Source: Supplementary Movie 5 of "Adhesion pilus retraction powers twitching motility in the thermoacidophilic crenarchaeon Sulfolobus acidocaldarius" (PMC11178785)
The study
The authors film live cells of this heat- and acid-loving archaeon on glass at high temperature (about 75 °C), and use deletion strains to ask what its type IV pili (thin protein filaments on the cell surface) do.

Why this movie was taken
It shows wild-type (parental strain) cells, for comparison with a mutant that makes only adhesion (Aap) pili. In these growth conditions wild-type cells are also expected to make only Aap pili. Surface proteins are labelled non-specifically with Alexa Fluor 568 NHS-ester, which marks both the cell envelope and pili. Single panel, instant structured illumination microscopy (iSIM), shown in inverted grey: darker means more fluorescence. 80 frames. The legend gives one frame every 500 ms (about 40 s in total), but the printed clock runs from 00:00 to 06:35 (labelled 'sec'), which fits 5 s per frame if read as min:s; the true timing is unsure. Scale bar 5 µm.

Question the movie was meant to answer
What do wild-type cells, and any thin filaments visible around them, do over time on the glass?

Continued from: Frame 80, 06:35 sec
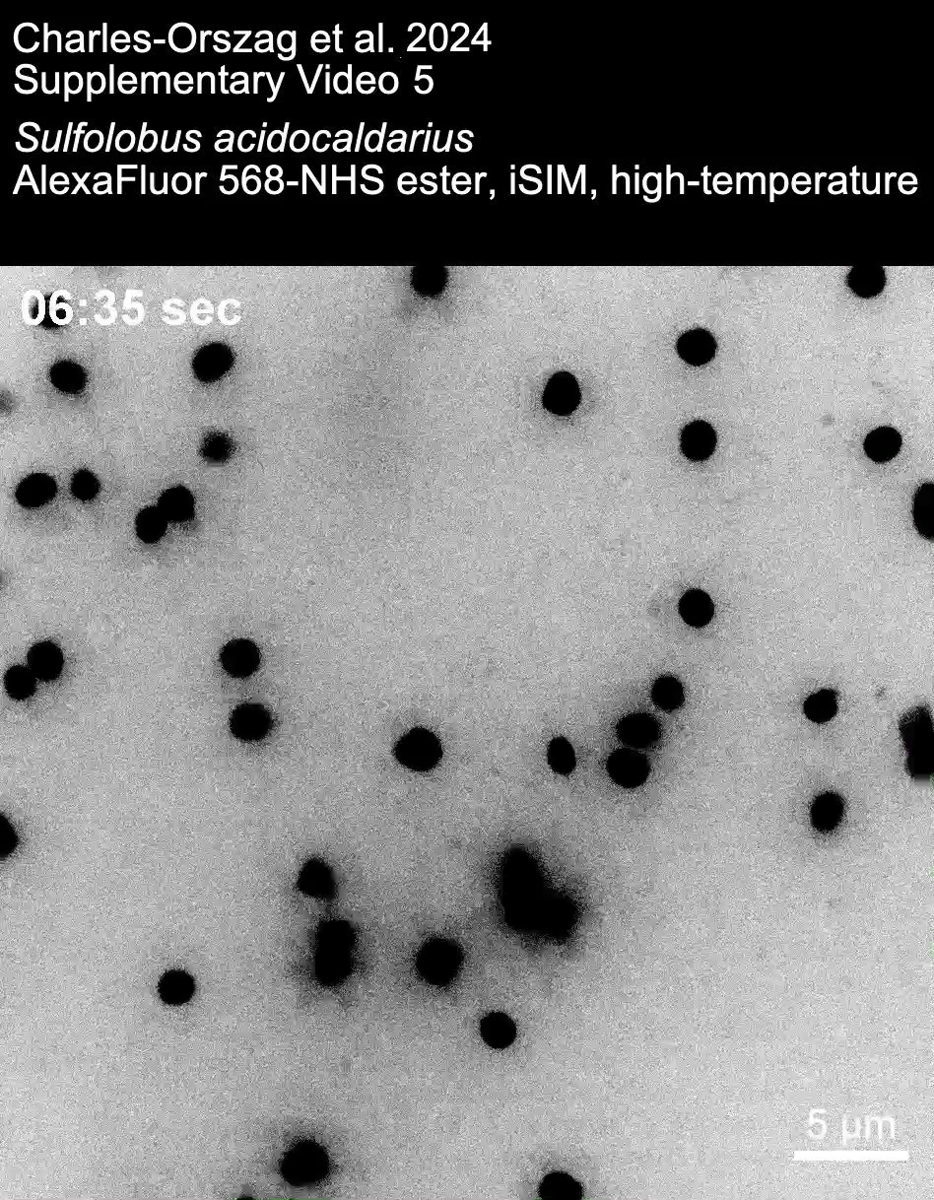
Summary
Wild-type *S. acidocaldarius* cells hold to hot glass by reversible attachments, probably pili. From other work, pili are assembled from pilins at the membrane. By 00:50 some cells moved individually while neighbours stayed put, which rules out stage drift alone. Many cells were either fixed to within about 0.1 µm or rocked by about a micrometre as if on a tether, and a jump could switch one state to the other (01:15-02:00). One upper-left cell went out, back and past its start over 4 µm (01:40-02:45), which resembles a long tether more than a run. Others were lost from the glass, some after being fixed for most of the movie (02:10, 05:15).

Fast, blurred cells that could be followed all travelled one way (01:15, 02:15-02:35, 03:40-04:00, 04:30-04:50, 06:00), so liquid carries unattached cells. It also explains the longest excursions, including the runner of 05:15-06:05, which sped up to free-cell pace. Other moves crossed that axis or opposed it (04:15, 04:40-05:00, 06:30), which a current explains poorly. At the end, an elongated newcomer lay against the spiky cell.

The clock is doubtful. Sister movies run at 0.5 s per frame, and blur within one exposure is a sizeable part of the step between frames, so the legend's 500 ms is more plausible than 5 s. Distances are unaffected.

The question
The movie answers partly. It clearly shows wild-type cells attaching, holding, shifting and detaching independently (00:50, 02:45, 04:45, 06:30). Filaments are barely resolved: a curved process on one cell and a straight one on another from 00:00, fine streaks around the central cells, and a line across a gap (02:20) that is hidden by 02:45 and partly back by 04:45.

The best filament clue is the cell with the curved process. It was fixed until 04:05, shifted 0.3 µm at 04:10, then moved about 2 µm between 04:35 and 04:50, along the process and against the free cells. It stopped with its centre where the far end had been, about 2.3 µm from its start, and the process was no longer visible. Retraction of a tip-anchored pilus fits best, but elastic recoil would look similar. Filament shortening, its driving force and pilus type remain unproven.

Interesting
1. The cell with the curved process relocates exactly to its far end at 04:35-04:50, whereas the straight process on another cell fades by 05:10 with only a 0.3 µm shift. Perhaps one filament pulled and the other detached or lifted. Confidence is moderate for the first, low for the second. Brighter pilin-specific labelling, faster imaging and an *aap* deletion would test it.

2. Neighbouring cells differ greatly in grip: the upper-left pair and a lone cell at right scarcely move over the movie, while others leave. Pilus number, direct S-layer contact or cell-cycle state could differ. The difference is clear; its cause is a guess. Tracking single cells under controlled flow, with pilus counts from correlative electron microscopy, would test it.

3. One cell keeps short, spiky projections that its neighbours lack, at least through 06:30, and thin streaks stay on the glass where an upper-right pair had been (05:00 on). These could be pilus bundles, shed pili, damaged envelope or adhering material. Persistence is clear, identity unknown. Correlative electron microscopy and pilin-deletion strains would distinguish these.

